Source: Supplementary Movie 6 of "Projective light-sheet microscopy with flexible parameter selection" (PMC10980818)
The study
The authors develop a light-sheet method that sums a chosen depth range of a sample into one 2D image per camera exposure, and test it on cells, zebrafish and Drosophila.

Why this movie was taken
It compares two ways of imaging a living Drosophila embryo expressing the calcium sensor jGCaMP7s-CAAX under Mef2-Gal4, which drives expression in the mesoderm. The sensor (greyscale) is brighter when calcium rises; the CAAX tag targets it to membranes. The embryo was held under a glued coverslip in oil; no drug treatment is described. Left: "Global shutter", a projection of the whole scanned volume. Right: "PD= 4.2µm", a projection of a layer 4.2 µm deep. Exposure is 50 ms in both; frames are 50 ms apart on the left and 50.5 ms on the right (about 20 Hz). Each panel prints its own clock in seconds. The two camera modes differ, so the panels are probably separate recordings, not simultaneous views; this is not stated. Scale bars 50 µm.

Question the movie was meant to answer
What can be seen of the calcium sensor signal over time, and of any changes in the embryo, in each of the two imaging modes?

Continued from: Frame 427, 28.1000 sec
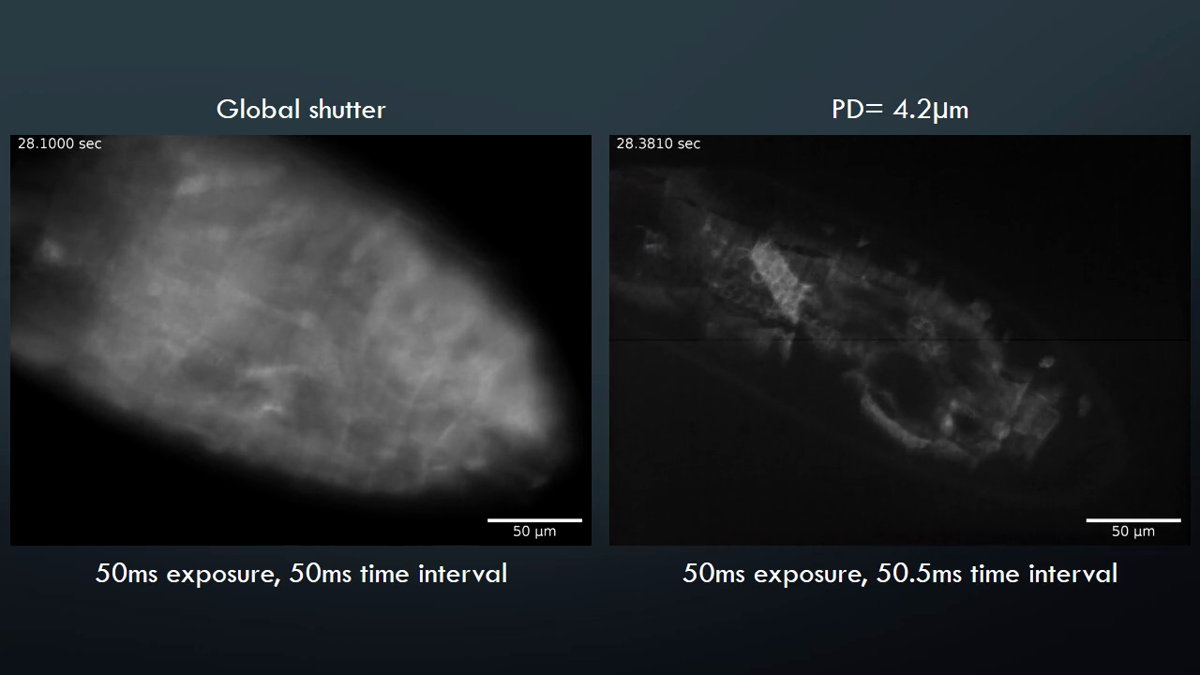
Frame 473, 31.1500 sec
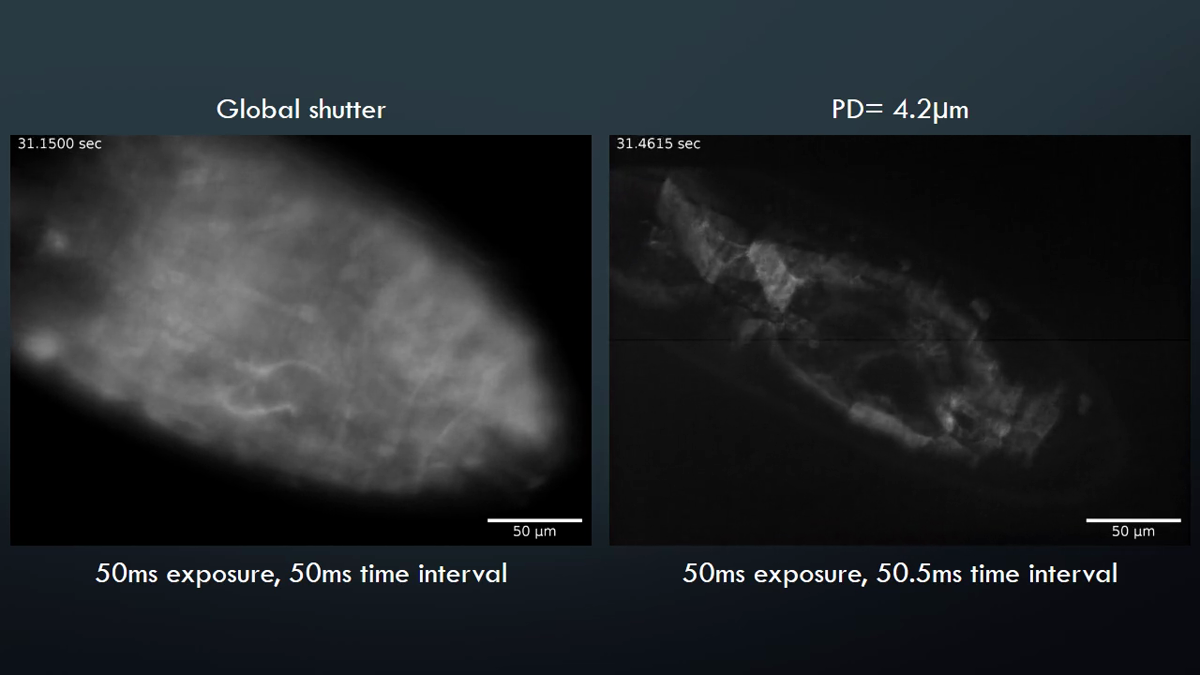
The active body-wall block contracts a second time before it has fully relaxed, and its neighbour away from the tapered end then lights up. In the 4.2 µm layer, the active block stays long until about 28.9 s, shortens by roughly a quarter by 29.8 s, holds, then dims and lengthens by 31.5 s. A renewed calcium rise before the first had cleared would explain this. Thin strands run from its corners to neighbouring tissue while it is short, probably attachments under tension.

The neighbour becomes faintly visible by 30.9 s and clear and long by 31.5 s. This is either early activation before shortening or muscle drawn into the layer. Cells near the tapered end flare at 28.9-29.3 s and partly fade. The opposite flank's band extends past the mid-body cluster, and one stretch brightens by 31.5 s, possibly a muscle starting to fire there.

In the full-volume projection, the flank fibres stay bright and bow into a loop, so their calcium probably remains raised, while a separate rounded patch brightens on that flank, farther from the tapered end.

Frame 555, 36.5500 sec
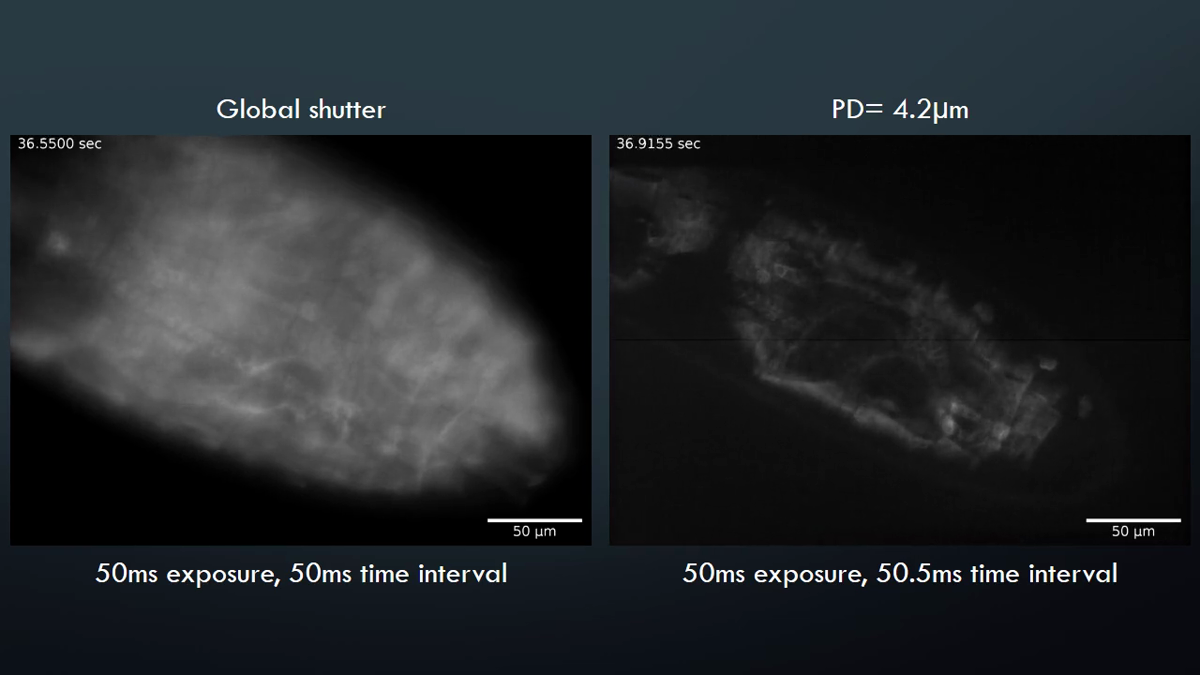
The body-wall row ends its run of contractions with an abrupt change, then stays nearly quiet. In the 4.2 µm layer, mostly between 32.0 and 32.4 s, the active block dims and spreads, the neighbour becomes a small, dim patch across a dark gap, and the tissue around the dark interior widens. The block's calcium has probably fallen, but such a fast regional change also suggests tissue moving through the layer, perhaps pulled by muscle outside it. The neighbour's shrinkage without brightening weakens the earlier suggestion that it was about to fire. From 33.3 s little moves until about 35.7-36.5 s, when tissue briefly bridges much of the gap and then draws back, so the row is still being pulled about without any block lighting up. Small rings persist where the block was from about 34 s, probably rounded cells or membrane folds.

The opposite flank's bright stretch loses its sharp ends and merges into a longer band, leaving firing there unproven.

In the full-volume projection, the looped fibres fade from about 31 s to 34 s. Spots nearer the tapered end brighten at about 33 s, weaken, and brighten again near 35.4-35.9 s. Calcium activity may have passed between neighbouring groups. The rounded patch stays bright to about 35.9 s and blurs away by 36.6 s.

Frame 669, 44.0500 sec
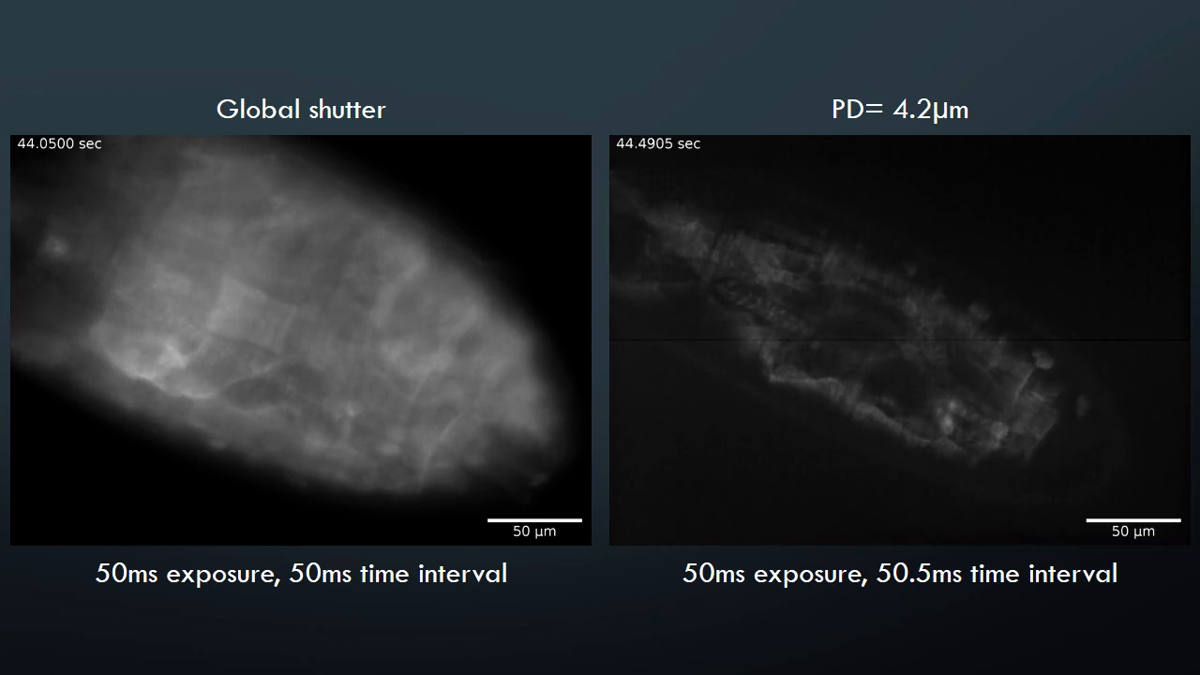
Muscle activity resumes after the lull, now in a different part of the body wall. In the full-volume projection, the looped fibres and a small spot at the flank edge brighten briefly by 37.8 s and fade by 40.4 s. A patch farther from the tapered end then brightens, peaking around 41.6-42.8 s, and the flank margin beside it is drawn into a curved fold. Calcium-driven contraction is likely, since depth shifts matter little here. By 44.1 s that patch has dimmed and a sharp-ended block beside it, toward mid-body, has lit up without obvious shortening, so activation probably passed between neighbours.

In the 4.2 µm layer, the dark gap in the body-wall row closes by 39.4 s, which supports the earlier displacement as reversible. On the opposite flank, one stretch brightens and kinks inward by 42.0 s, dims by 43.2 s and largely straightens by 44.5 s. This fits a brief contraction there better than the unproven event at 31.5 s did, though the layer could also have caught folding tissue.

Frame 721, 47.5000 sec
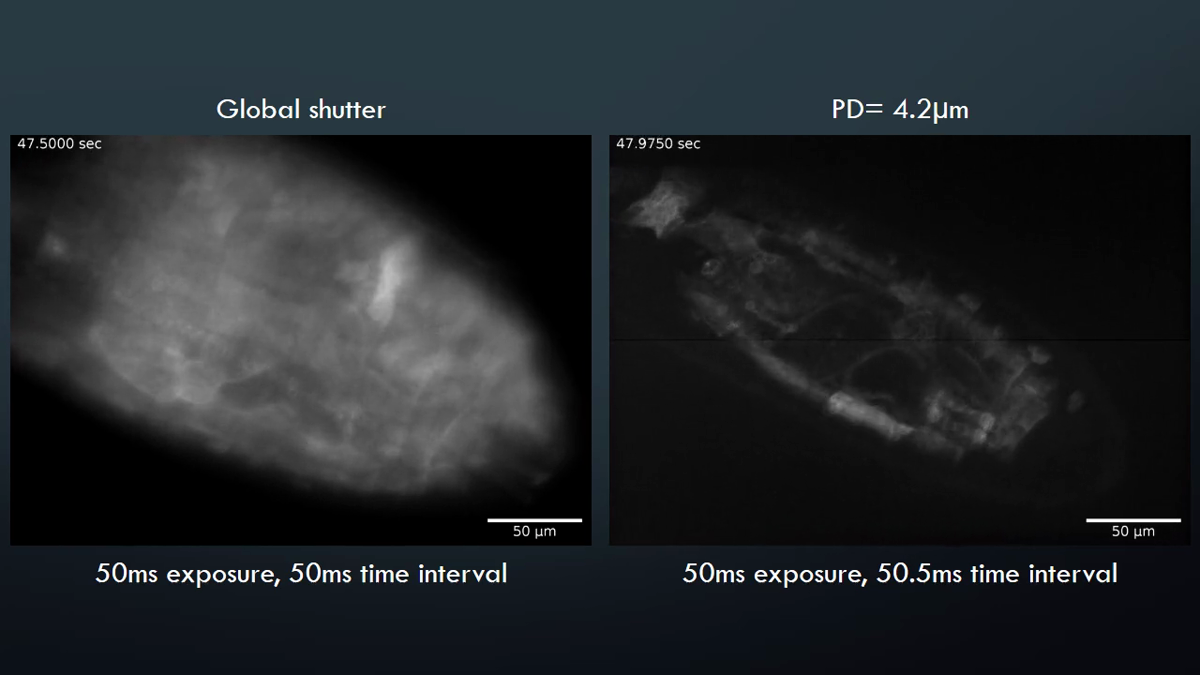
Separate body-wall muscles now fire on both flanks. In the 4.2 µm layer, a block at the end of the earlier row, away from the tapered end, lights up by 45.0 s while still long. It shortens by roughly a quarter over the next second and stays compact and bright to 48.0 s, its corners drawn into points, probably by attachments under tension. Light before shortening again fits calcium driving contraction. From about 45.5 s to 47.8 s the block's near end travels roughly 30 µm away from the tapered end and the tissue behind it follows, so the whole row is probably being hauled by this muscle and others beyond it. The opposite flank straightens into a thin band by 46.3 s, probably pulled taut, and one sharp-ended stretch brightens by 48.0 s without clear shortening. This could be early activation, or muscle brought into the layer.

In the full-volume projection, the earlier block and patch fade as a muscle running across the embryo's axis, nearer the tapered end, brightens from 45.1 s, plateaus, then rises again by 47.5 s. Two successive calcium rises are likely. The body margin beside it is drawn in by about 4 µm, so it is probably pulling. Its orientation suggests a transverse body-wall muscle.

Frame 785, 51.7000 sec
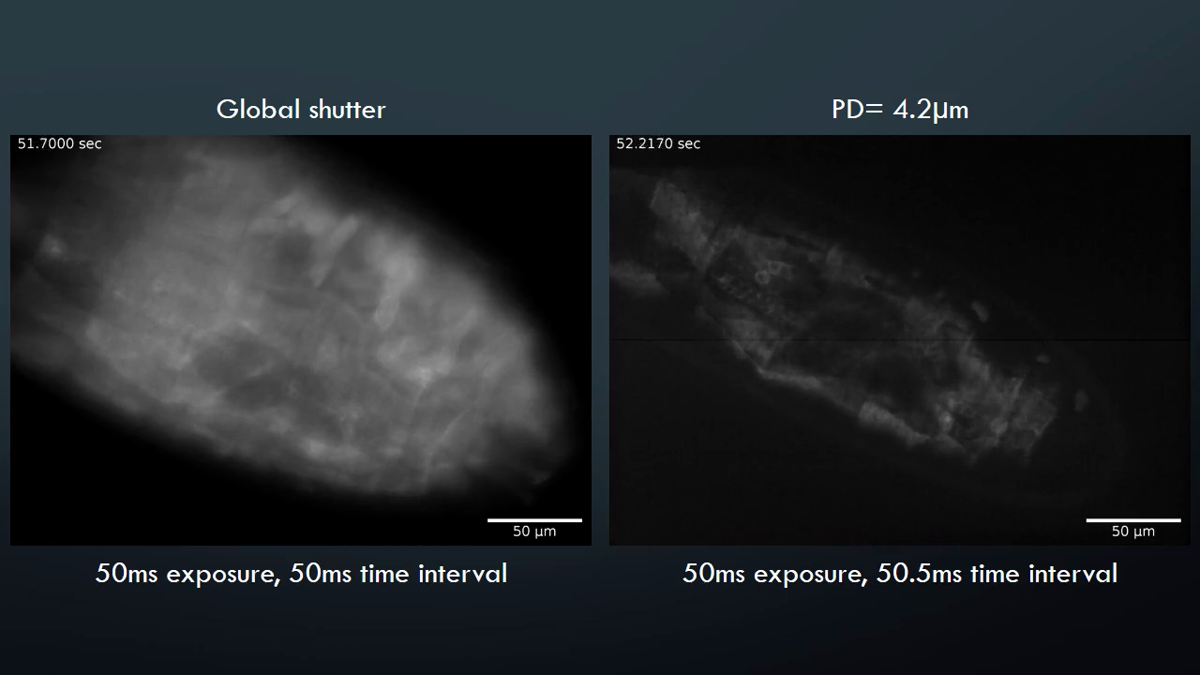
The stretch on the opposite flank now proves to be a firing muscle: it lit up before shortening, so early activation explains the last note better than muscle merely drawn into the layer. In the 4.2 µm layer, it shortens by at least a third between 48.0 and 49.3 s, its ends pulled into points, then dims by 50.1 s and lengthens by 51.5 s, as expected when calcium is cleared. Over the same period both flanks fold in to a narrow waist beside it, then reopen by 52.2 s. This supports the idea that muscle squeezed the body in the similar pinch at 19.4 s, though depth shifts may exaggerate it. The block at the end of the earlier row dims and lengthens.

In the full-volume projection, the transverse muscle peaks near 49.6-50 s and fades by 51.7 s. The body margin beside it sinks inward by about 7 µm at the peak and springs back as it dims, so the muscle develops force even though its own shortening is hard to see. Depth shifts cannot easily cause this, so a calcium-driven contraction is likely. As it fades, a roughly parallel muscle toward mid-body becomes visible, so activation may be passing to the neighbouring segment.

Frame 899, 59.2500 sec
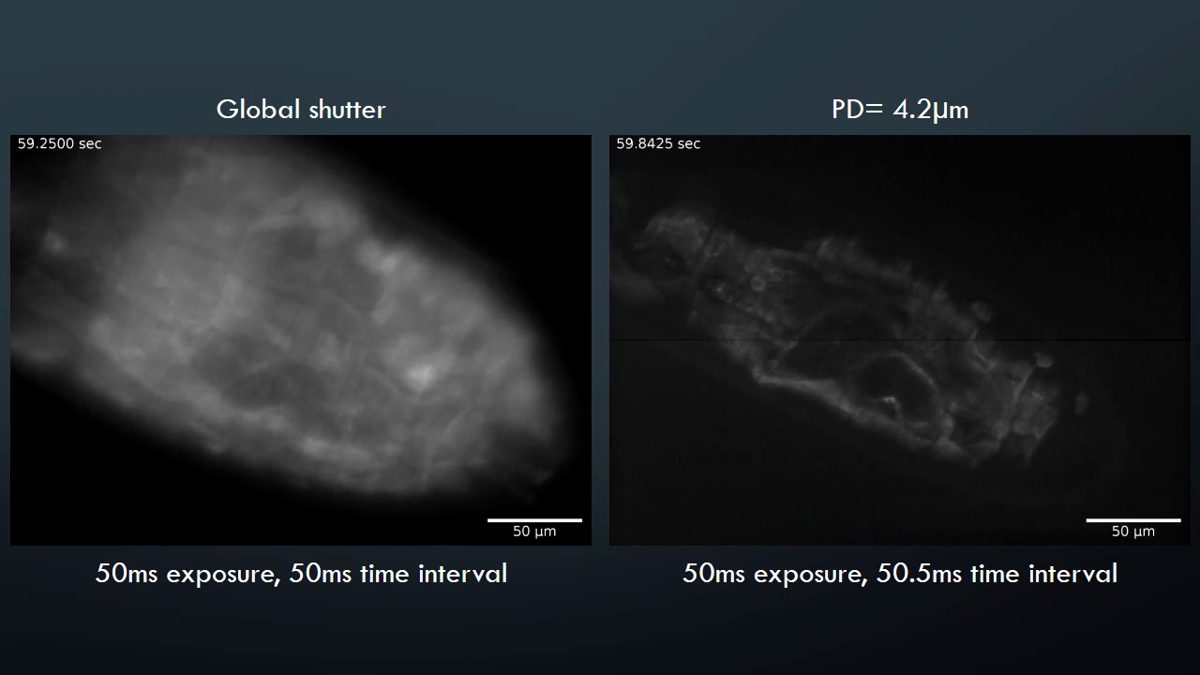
Body-wall muscles fire in brief bursts at separate sites, and gut muscle inside the embryo then probably fires too. In the full-volume projection, the transverse muscle nearer the tapered end brightens again by 53.1 s and dims by 55.4 s, while its mid-body neighbour fades. The body margin beside it again sinks in, as in its first contraction.

On the opposite flank, farther from the tapered end, a lengthwise row fires block by block: the outer block lights up at about 52 s and the next, closer to mid-body, at about 53.4 s. They dim in the same order, the outer one first. A mid-body block brightens twice, at about 54.3 and 56.2 s, keeping its squared outline without clear shortening. A compact patch near the tapered end then brightens through 59.3 s.

In the 4.2 µm layer, the body wall stays mostly quiet. The dark interior was already in view when its rim began to shine at about 56.5 s. The bright part peaks on the side toward the tapered end at about 57.6 s, then farther round at about 58.4 s, as the opposite side folds inward. This is probably visceral muscle around a gut loop carrying a calcium rise; in other embryos such pulses trigger gut contraction (PMC9275821). Small depth shifts could still contribute.

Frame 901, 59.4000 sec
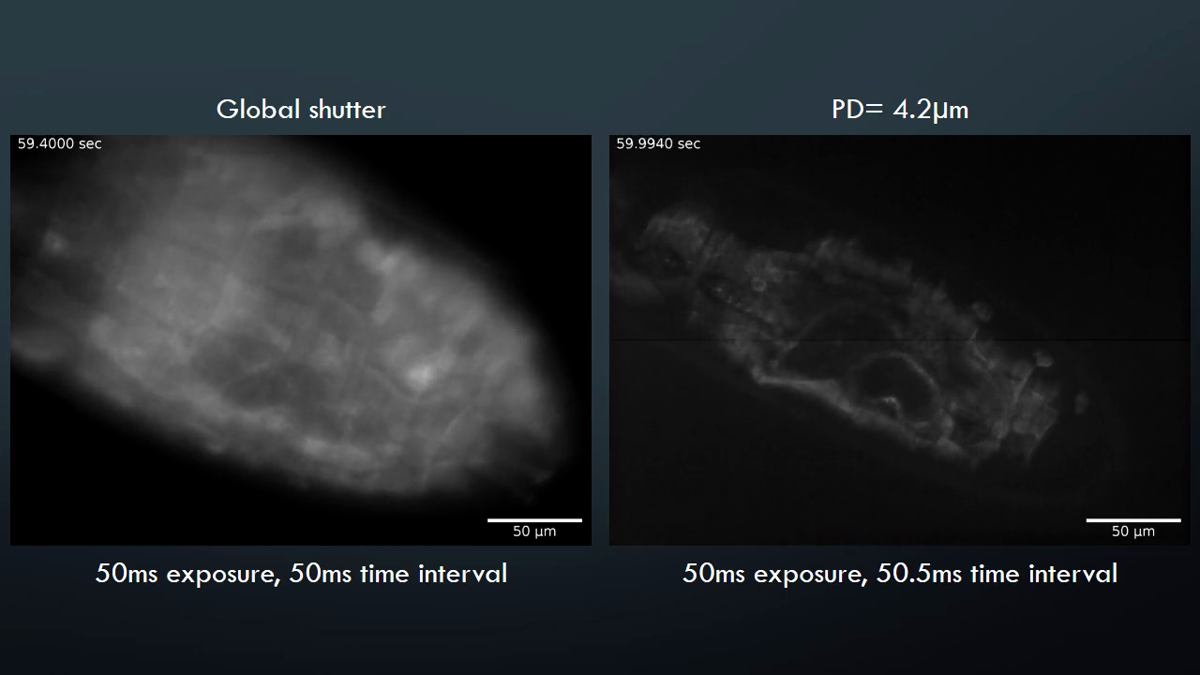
The muscles do not visibly change over these last 0.15 s, which is short compared with the twitches seen earlier: those took roughly half a second to several seconds to rise, shorten and recover. In the full-volume projection, the compact patch near the tapered end stays bright without shortening. Its calcium is therefore probably still raised, but the recording ends before any decay could confirm a transient. In the 4.2 µm layer, the probable gut loop keeps its infolded shape, with its rim still outlined but dimmer than at its peak. Its bright rim therefore rose and is now falling, as a transient in visceral muscle would, although movement through the layer is not excluded. The body wall is quiet.

Across the minute, the best-supported calcium rises are those in which a muscle brightened, then shortened or pulled on the body wall, and recovered. They came as local, repeated bursts, sometimes passing between neighbours, with no embryo-wide wave. Whether nerve or muscle itself triggers them remains unknown.

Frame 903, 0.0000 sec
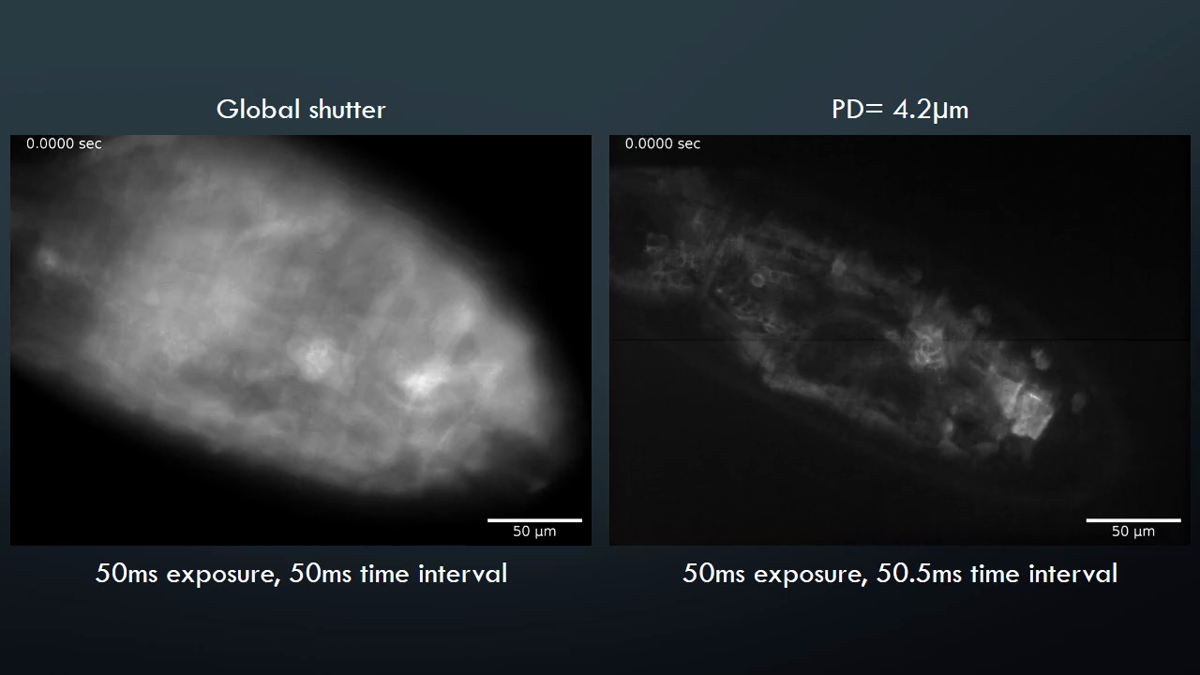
The clocks on both panels have returned to zero, so the movie is replaying its first frame; the mesoderm has not suddenly re-brightened or moved.

Setting the end beside the start shows what the minute changed. In the full-volume projection, the mid-body patch has gone by 59.4 s. The patch near the tapered end, however, overlaps the same place at both times, and it faded and brightened again in between. The same cells have therefore probably raised calcium repeatedly, since strong sensor expression alone would not fluctuate this way. The general dimming by the end, steepest in the first seconds, could come from bleaching.

In the 4.2 µm layer, the mid-body cluster has lost about half its signal, leaving only faint borders, and the box-like muscle is dimmer but still squared. The dark interior that became the probable gut loop has little visible rim at the start. Bleaching, falling calcium and movement could each contribute. One small ring is already present at the start in nearly the same place, so it is more likely a rounded cell than a fold left by contraction, as the 36.55 s note allowed.

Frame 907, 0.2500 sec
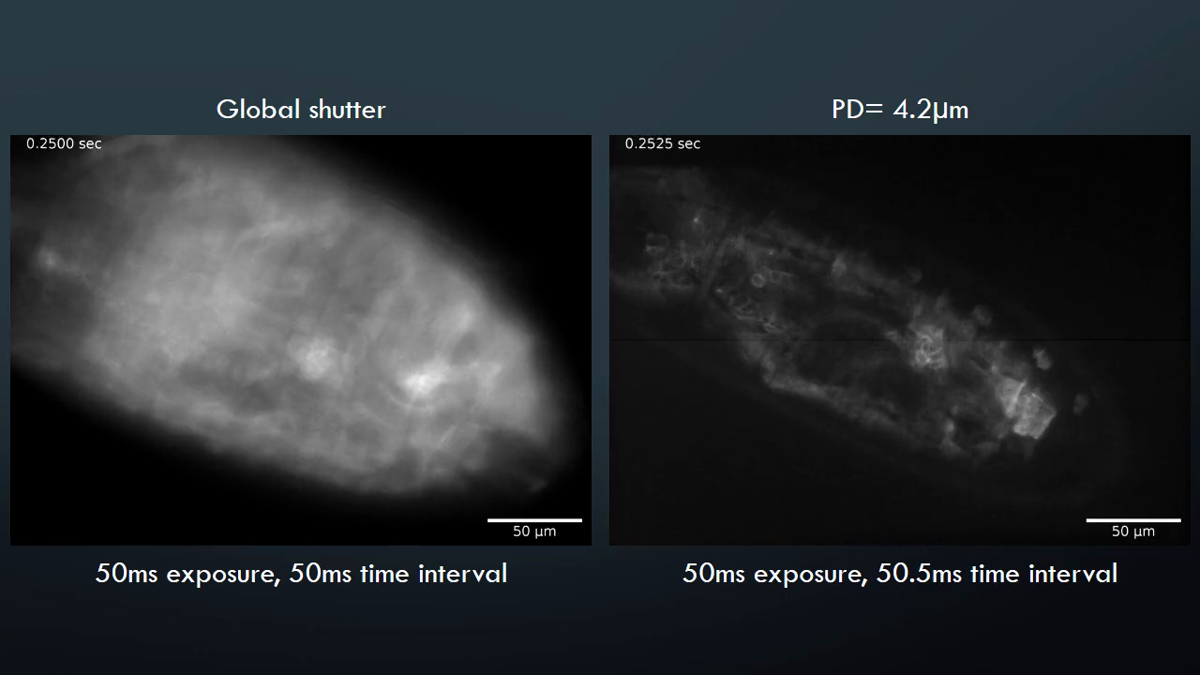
The box-like muscle near the tapered end is already dimming within the first quarter-second. This is a replay of the opening, so it refines the timing of the relaxation noted at 1.15 s and is not a new event. In the 4.2 µm layer, the box loses about a tenth of its signal while its corners stay put, and the adjoining cells toward mid-body lose less and so become relatively brighter. The small isolated cells beside it change only slightly, and the mid-body cluster, the flank bands and the small ring stay in place, so the change is local.

A smooth fall inside a fixed outline fits calcium being cleared from this muscle. The rate, about a tenth in a quarter-second, matches the halving seen over the first second or so, and is plausible for a sensitive, relatively slow sensor of this family. Tissue sliding or tilting through the layer is less likely, because the outline does not shift, but a slight tilt cannot be excluded.

In the full-volume projection, both bright patches and their surroundings dim together by about 2-3%, which looks like bleaching and gives no sign of a calcium transient.

